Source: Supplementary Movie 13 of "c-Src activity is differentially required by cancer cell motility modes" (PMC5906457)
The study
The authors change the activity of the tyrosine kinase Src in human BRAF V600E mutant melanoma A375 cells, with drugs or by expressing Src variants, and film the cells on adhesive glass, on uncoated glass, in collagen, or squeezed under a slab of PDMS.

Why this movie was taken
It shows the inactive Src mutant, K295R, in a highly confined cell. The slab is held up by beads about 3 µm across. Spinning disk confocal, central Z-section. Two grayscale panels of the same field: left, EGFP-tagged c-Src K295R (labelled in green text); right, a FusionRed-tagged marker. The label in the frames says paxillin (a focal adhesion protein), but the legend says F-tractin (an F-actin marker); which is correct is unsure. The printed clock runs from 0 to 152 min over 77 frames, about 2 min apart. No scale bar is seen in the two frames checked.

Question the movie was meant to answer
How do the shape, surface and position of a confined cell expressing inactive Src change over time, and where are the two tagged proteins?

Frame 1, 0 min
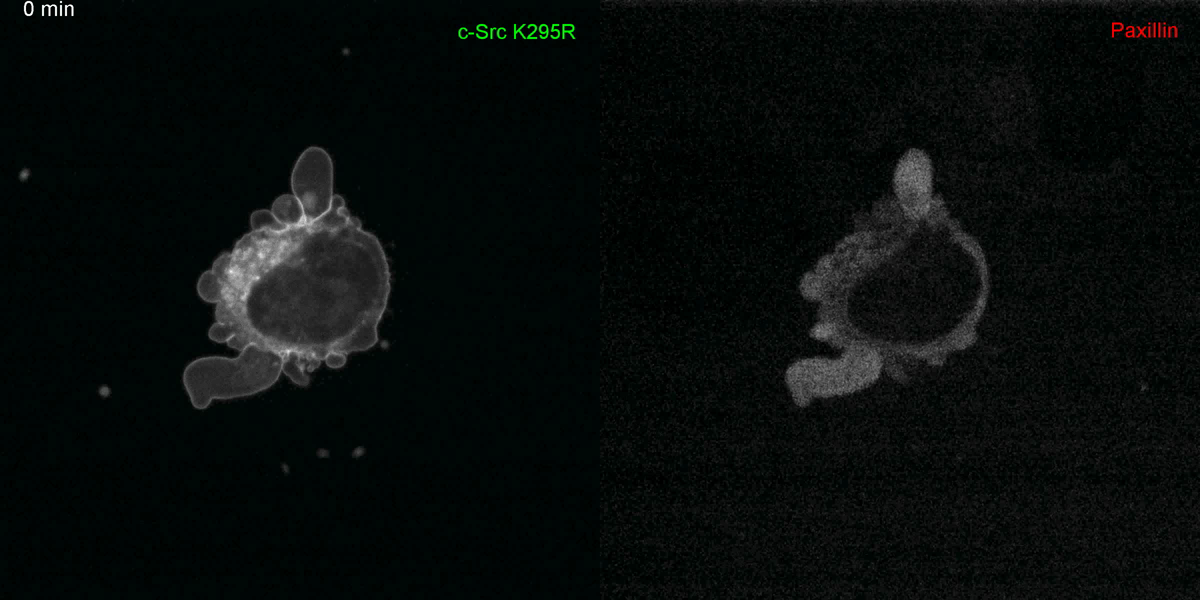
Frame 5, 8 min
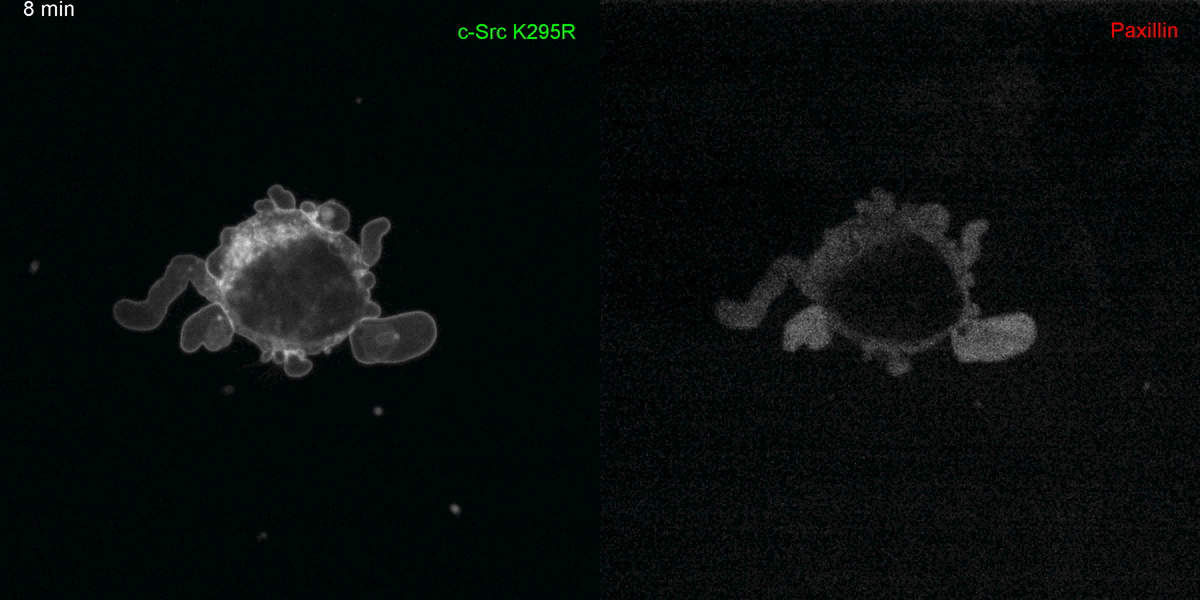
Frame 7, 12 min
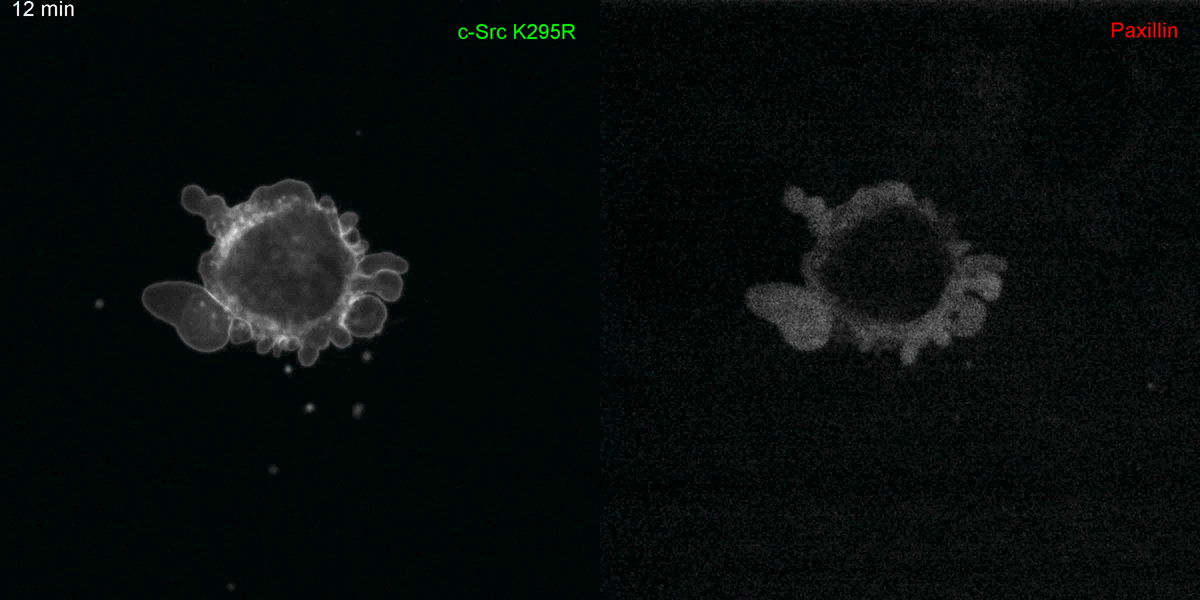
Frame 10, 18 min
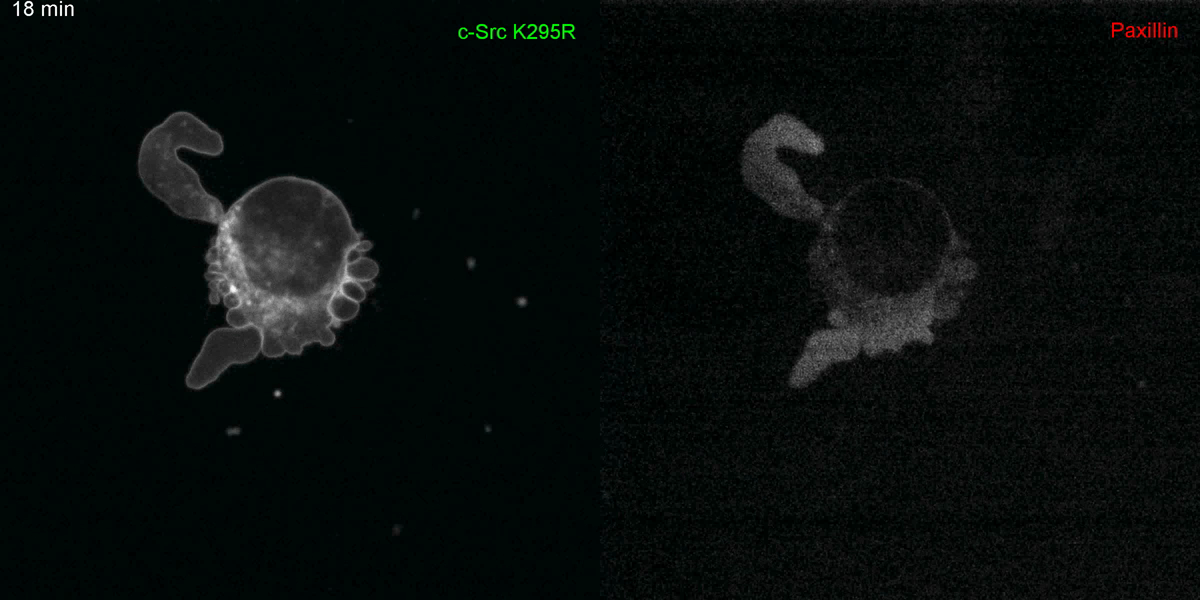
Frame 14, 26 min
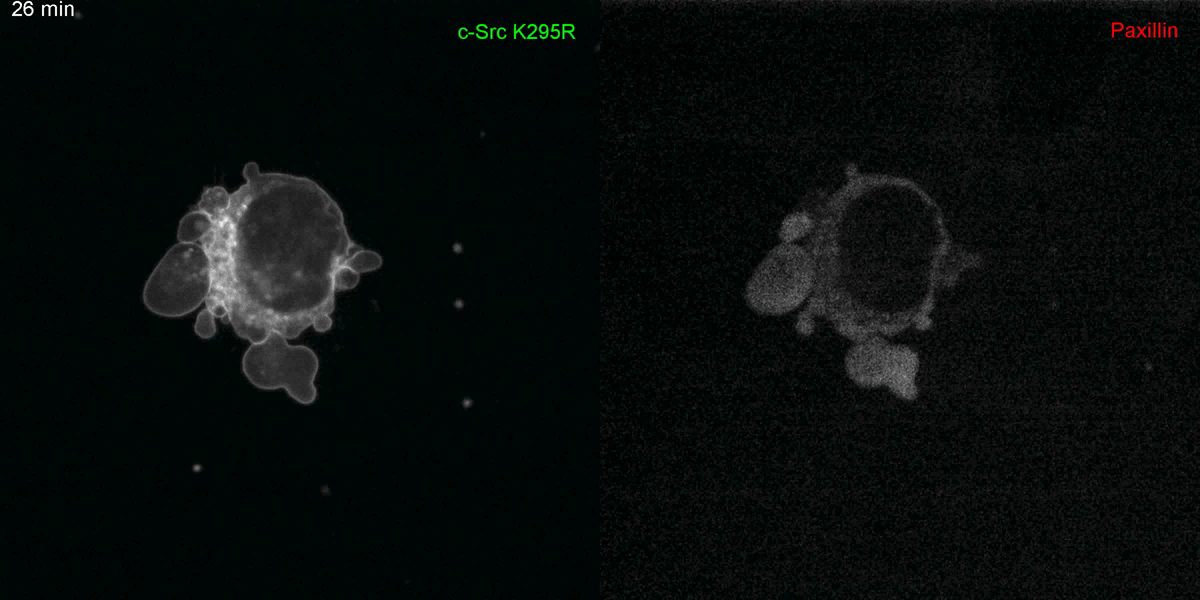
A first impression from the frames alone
Competition between large blebs ends when the nucleus crosses the neck. Seen: up to about 54 min, large blebs on different flanks inflate, shrink and replace one another, usually over several minutes, and the body barely moves. From 58 min, through the frames where the front is visible, the body makes no new bleb of comparable size, only small ones and the blebs beside the neck. The nuclear compartment persists and the body later follows it. Inference: moving the nucleus and much of the cytosol may lock polarity, either by draining the body of cytosol or because a nucleus-filled protrusion cannot be squeezed back through its neck. Nuclear entry would then act as a ratchet that turns a transient bleb into a lasting leader.

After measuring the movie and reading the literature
Nucleus enters one bleb and rivals vanish
In one squeezed melanoma cell, and apparently in two others, large membrane bulges replaced one another until the nucleus slipped through the neck of one; that bulge then stayed while in view and large rivals disappeared, but whether the nucleus caused this is untested.

What is not tested comes first: no movie here removes or softens the nucleus, measures pressure, or gives enough cells to compare leader lifetimes. The first reader's own refuter is also met once. In Movie 9 a cell keeps essentially one leader for about 90 min with its nucleus in the body (by eye), so nuclear entry is not necessary.

The observation itself is confirmed. A melanoma cell squeezed to about 3 µm throws out large pressure-driven blebs that compete for nearly an hour. The second-largest protrusion has a median of about 2,500 px2, some 11% of the body. At 50-52 min a new narrow bleb appears; the nucleus noses into its neck, straddles it at 56 min and is through by 58. From 60 to 112 min no rival above 518 px2 is measured, apart from one bad body fit. The body halves and follows at about 2.6 times its former net speed. Total area is conserved across the change, so this is redistribution. The body was slow before, not still, and the leader later swings about its neck.

The sequence appears in 3 of 3 cells with passage: this one, the EGFP control of Movie 8 and one cell of Movie 11. The nucleus is clearly outlined only in the first; in the others passage is inferred from the shrunken body. In all three the nucleus enters a young bleb while an older large one is still out, and the older one is lost within minutes. Since the control does it, the Src mutant is not needed.

The ratchet reading is only partly supported. For it, an empty leader in Movie 8 dominated for about 18 min and then collapsed, whereas none of the three nuclear leaders was seen to collapse. Against it, the nuclear leader in Movie 8 could be watched for only about 20 min, hardly longer. Remaining protrusions there still reach 16% of the small body. In the main cell the older rival was already shrinking before entry. In Movie 12, with active Src, one nucleus-filled broad bulge was reabsorbed as a large bleb formed opposite, so the claim is confined to narrow necks. Draining of the body and jamming of the nucleus are inferences.

The source text read, Figs 4-6 and the legends do not mention nuclear passage; Fig 7 and the supplementary images were not opened. The nearest paper opened says these blebs generally exclude the nucleus. The most relevant survey could not be opened. The decisive test is leader lifetime with and without passage in many cells, then in enucleated and lamin-depleted ones.

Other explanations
1. Volume dominance, nucleus as passive cargo (about 35%). FOR: 1 of 1 cell in Movie 9 reaches one leader without nuclear entry; in the left cell of Movie 11 a large leader also exists with the nucleus apparently in the body; the source stresses dominance of a large stable bleb; a check says such blebs generally exclude the nucleus. AGAINST: the empty leader in Movie 8 collapsed.
2. Common cause, a contraction that both expels the nucleus and sets polarity (about 20%). FOR: in the main cell large blebs were mainly on the lower side from about 40 min and the rival shrank before entry. AGAINST: in Movie 8 the final bleb is on the side opposite the previous leader. Not separable without perturbation.
3. Geometry: a halved body cannot make large blebs. FOR: the body halves or more; in Movie 8 residual items reach about 16% of it. AGAINST: in the main cell rivals fall from about 11% to at most 5%. It overlaps with draining.
4. Src K295R effect: unlikely (<5%), as the EGFP control does the same (1 cell).
5. Focus or segmentation artefact: <3% in the main cell.
POSSIBLE REFUTER: in Movie 12 (Y529F, 1 event) the nucleus moves into a broad bleb at frames 77-82, a large new bleb forms on the opposite side at 82-84 and the nucleus-filled bulge is reabsorbed. It had no narrow neck, so the claim is limited to passage through a neck.

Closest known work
Nearest opened: PMC4522647 (Eps8, A375 leader blebs; opened by keyword). Same cells and bleb type; says the large bleb generally excluded the nucleus. Left as new: the nucleus passing through the neck, into a young bleb, with loss of older rivals (3 cells).
PMC13364714 (CD44/EGFR, polarised leader blebs; opened by keyword): polarity held by EGFR-PI3K signalling; no nuclear passage found by the words searched.
PMC8253594 (ADF/cofilin; opened by keyword): nothing on nuclear position returned.
PMC4328143 (stable-bleb switch by contractility; abstract only).
PMC8684732 (survey of cancer cell anatomy in nonadhesive confinement): likeliest place for nuclear position, not openable, so novelty is not secured.

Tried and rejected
Opening-based segmentation merged body and leader after 58 min; replaced by disc fitting. Movie 9 was not measured because the script stopped, and Movies 10-12 were judged by eye. No micrometre speeds: no scale bar in the movie. Whether the red marker is paxillin or F-tractin was not settled; the finding does not depend on it. Searches on nuclear position in blebs returned mostly nuclear-envelope blebs and germ cells.

